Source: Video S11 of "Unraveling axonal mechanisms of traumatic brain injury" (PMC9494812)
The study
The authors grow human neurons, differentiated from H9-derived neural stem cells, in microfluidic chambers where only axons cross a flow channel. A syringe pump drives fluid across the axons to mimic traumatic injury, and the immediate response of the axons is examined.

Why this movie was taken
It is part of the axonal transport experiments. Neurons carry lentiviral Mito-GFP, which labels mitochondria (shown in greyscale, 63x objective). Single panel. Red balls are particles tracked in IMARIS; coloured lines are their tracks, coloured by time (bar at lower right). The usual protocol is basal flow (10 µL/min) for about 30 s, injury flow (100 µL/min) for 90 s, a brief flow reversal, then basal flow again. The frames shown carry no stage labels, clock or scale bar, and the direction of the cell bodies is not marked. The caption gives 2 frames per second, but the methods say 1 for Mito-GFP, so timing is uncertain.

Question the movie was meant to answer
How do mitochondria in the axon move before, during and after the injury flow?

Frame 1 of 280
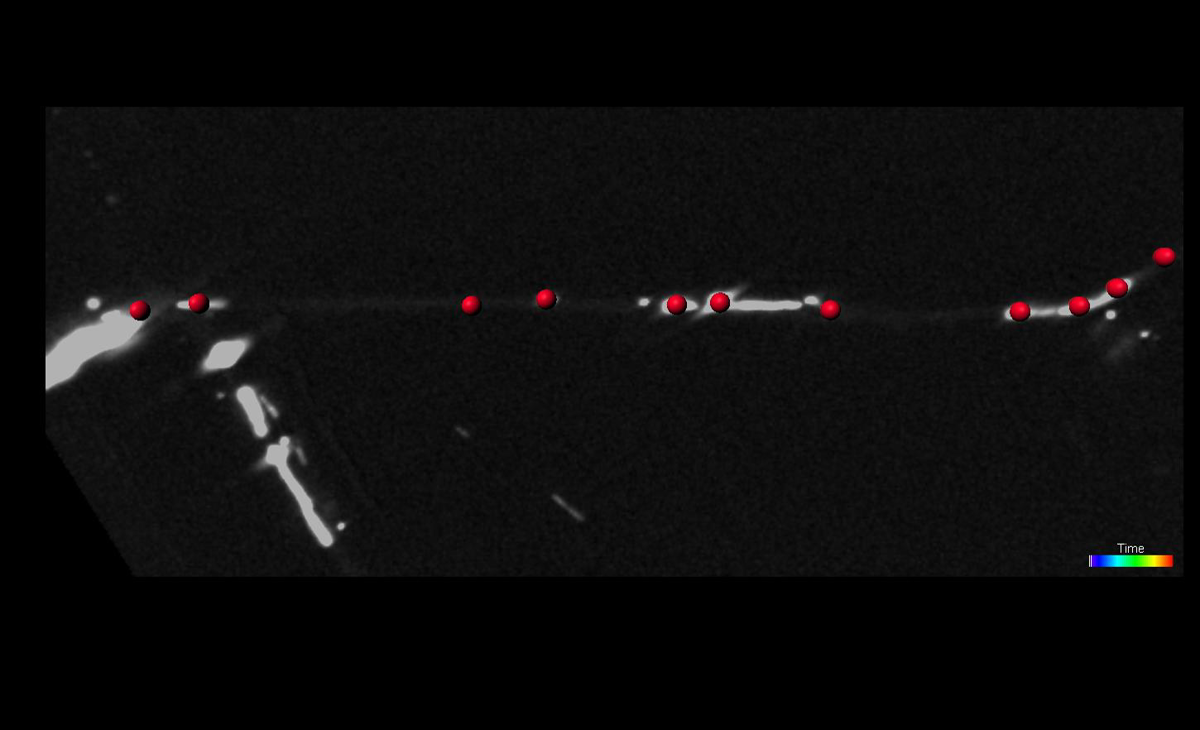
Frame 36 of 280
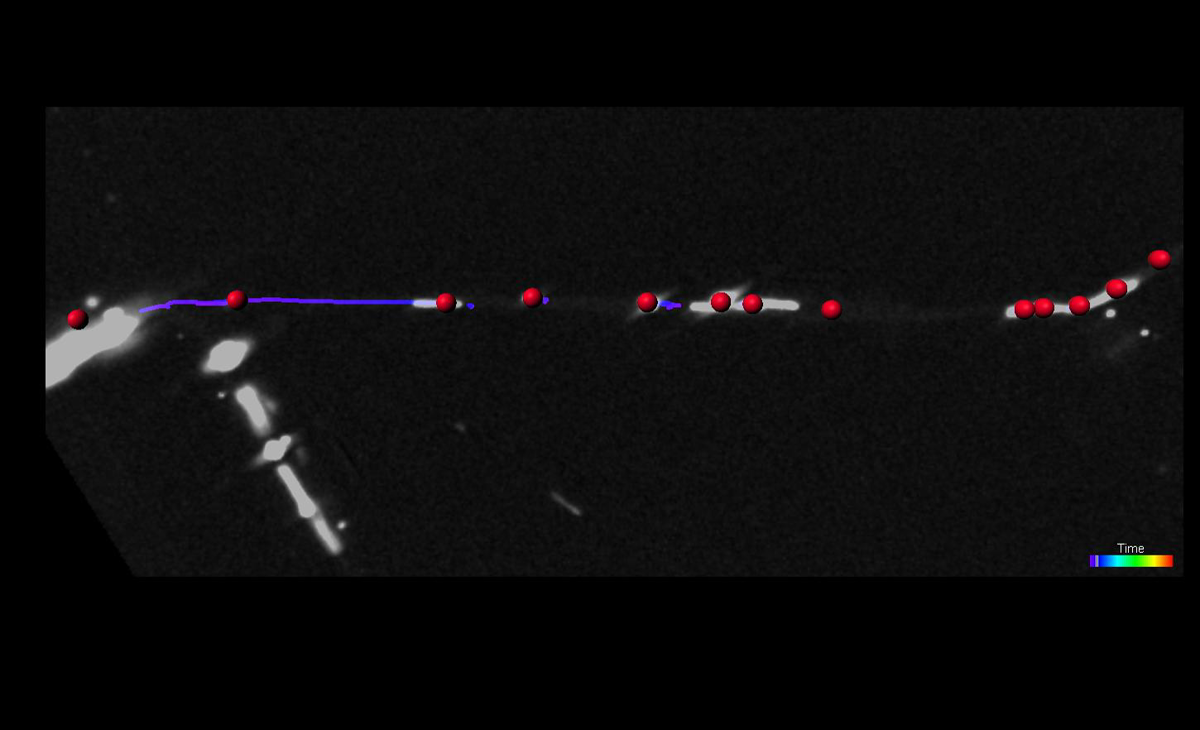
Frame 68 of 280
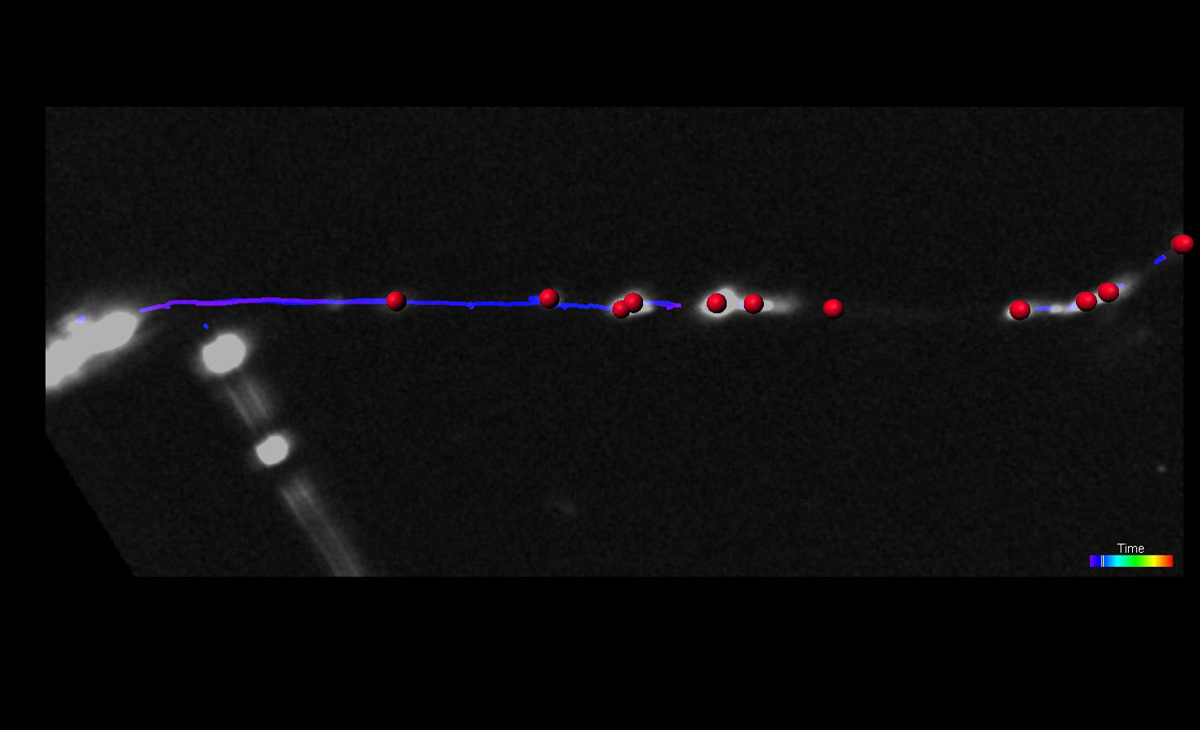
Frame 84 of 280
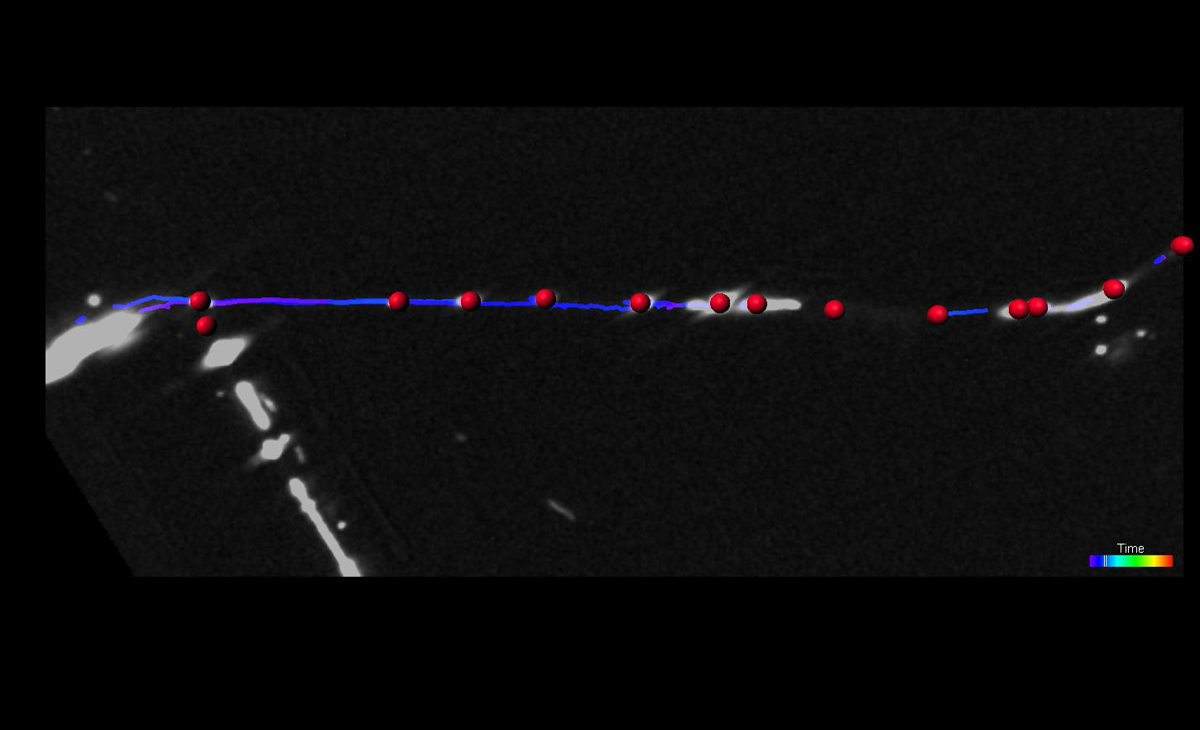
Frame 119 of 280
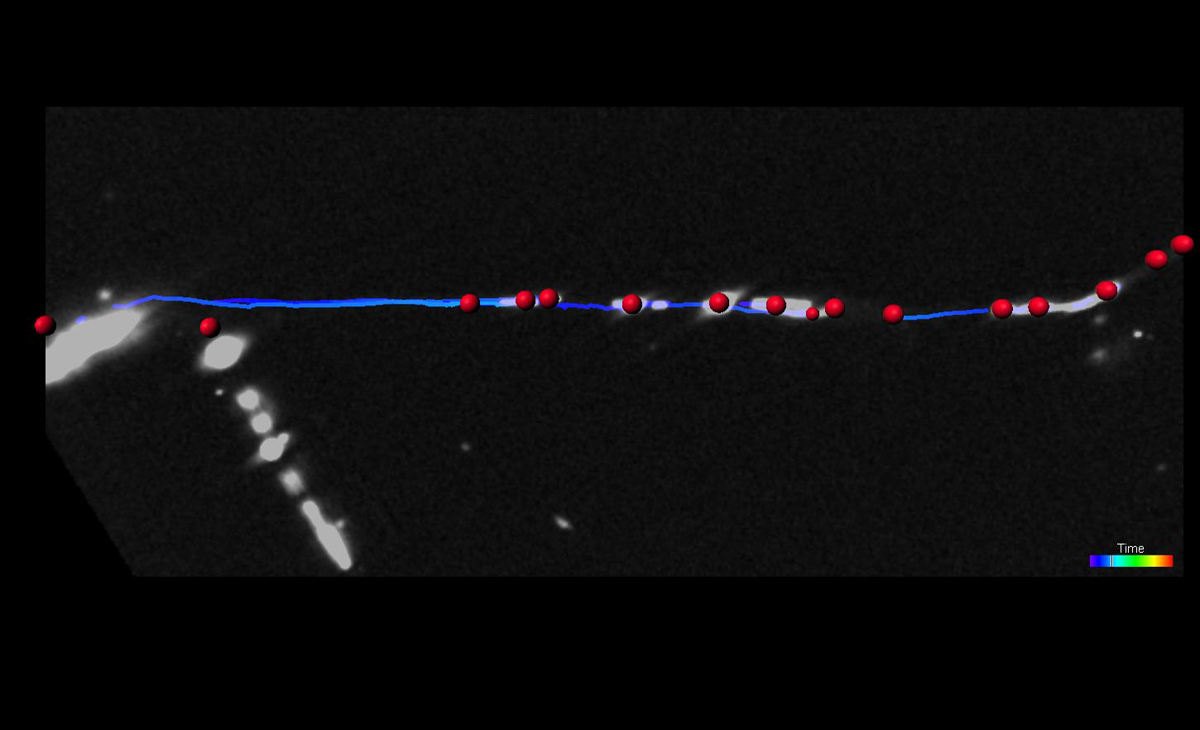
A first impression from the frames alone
Traffic shifts downstream: delivery stops while outward departures from the central cluster begin. Seen: before 138 several mitochondria enter and cross the empty stretch, but none completes an outward crossing of the gap beyond the central cluster. After about 150 no new one enters the empty stretch, while about four bodies cross that downstream gap and the central cluster thins and separates. Inference: two explanations compete. The cluster may be a waystation that releases earlier arrivals after a delay. Alternatively, strain or a signal after the displacement may release docked mitochondria while the bent entry region blocks supply. A simple global arrest fits neither.

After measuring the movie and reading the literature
Upstream mitochondrial traffic "stop" is lost focus
In this one axon, mitochondria seem to stop entering one stretch just as others leave a cluster further along, but the stretch has bent out of focus with one blurred body still moving into it, and the first of the four to leave was already on its way before the axon was displaced.

No no-flow mitochondrial movie is supplied and bodies inside the saturated cluster cannot be identified, so the cause of these movements is untested. What can be tested is whether traffic in this one axon really switches at the displacement.

The downstream count stands. Four of four completed crossings of the gap fall after frame 138 and none before (kymographs 7, 9). Fig. 7G shows the same axon and marks rightward as anterograde, so 'outward' is correct. The start of these departures is less clean: one of four was already moving out along a lower lane at frames 85-132, before the displacement. The other three left the edge only after about frame 200, which counts for the first reader.

The upstream half fails. After the jump the axon bows and part of it leaves focus, so an empty image there is not an empty axon. The mitochondrion that entered near frame 142 vanishes, reappears at frame 160 and reaches the cluster by about 203. Late on, one blurred body moves right along the shaft line at 2.2 px/frame, from x=331 to 383, while two particles on the axon drift left by 6-14 px and nearby fixed objects stay put. It is 16-26 px wide, against 7-10 px for three in-focus movers. It is probably a defocused mitochondrion; it is a single case and nearly halts after frame 273. Between frames 160 and 250 entries cannot be read either way, so a temporary fall in supply remains possible. Video S12 shows comparable fading: its right-hand mitochondria fall from about 245 to under 25 at 190-210 s and return to 111 at 220 s.

The early departure is probably the first arrival passing slowly through the cluster: the tracked particle is lost at x=694 and one reappears at 736 two frames later, lengths are compatible, and the authors' cyan track runs past the cluster unbroken. That is inference. Slow passage beside stationary mitochondria, then onward travel, is known in zebrafish axons (PMC6579510), although pauses there last seconds.

The paper reports more moving mitochondria during and after injury and plots these tracks, without counts by segment. Release of the three later bodies by displacement or flow is therefore not excluded, at about 15%. I claim nothing beyond this axon. The 'shift' combines unreadable focus upstream with a downstream burst of four events, one of which began too early to be a response.

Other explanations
1. Strain or a signal after displacement releases docked mitochondria. For: completed crossings 0 before 138 and 4 after, 3 of 4 departures start after it, and the paper reports more moving mitochondria during and after injury. Against: 1 of 4 started before; gate and cut were chosen after viewing; one axon; no no-flow movie. About 15% that it contributed to the 3 later crossings.
2. True supply block at the bend. Against: 1 body traversed the bent stretch during flow and 1 blurred body moved in at frames 254-280. Untestable at frames 160-250. About 10%.
3. The late blob is debris or a static body swung by the axon. Swinging is contradicted: two axon particles move left 6-14 px, a speck and a fibre stay put, the blob moves right 52 px. Debris drifting along the shaft line is not excluded, about 15%. Even then the defocused stretch cannot show that delivery stopped.
4. Flow drag carries the bodies along the axon. Against: they move along it in separate runs while it is displaced sideways; the first starts before the displacement. About 3%.

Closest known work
Nearest: PMC6579510 (opened, passages), zebrafish axons: mitochondria near a stationary one spend more time paused or slow, and after a pause mostly continue in their original direction. Same: slow passage through an occupied site then onward travel. Differs: in vivo, no injury, pauses of seconds rather than about 100 frames.
PMC9494812 (source, opened): same axon, more motion in both directions after injury; no count by segment.
PMC13131547 (opened, passages): model of temporary mitochondrial jams that relieve themselves; simulation, no flow injury.
Not opened, search openings only: PMC3876979 (impulse conduction increases mitochondrial transport), PMC3407799 (oxidative stress inhibits it).
Left as new: nothing established; only the untested possibility of release at the far edge of a cluster.

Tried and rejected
Duplicate frames: none; the 137-138 change is the largest in the movie. Single-row kymograph first suggested a true stop after 153; it misses the bowed path and blurred bodies. Smoothed profiles before frame 253 are not used, because coloured IMARIS trails leak into them. Automatic front tracking of the departing body failed because red balls cover it. Cluster intensity is not used for thinning: saturation and overlay. The S12 left-side measure is contaminated by clock text; only right-hand objects are used. No significance test is offered because gate and cut frame were chosen after viewing.

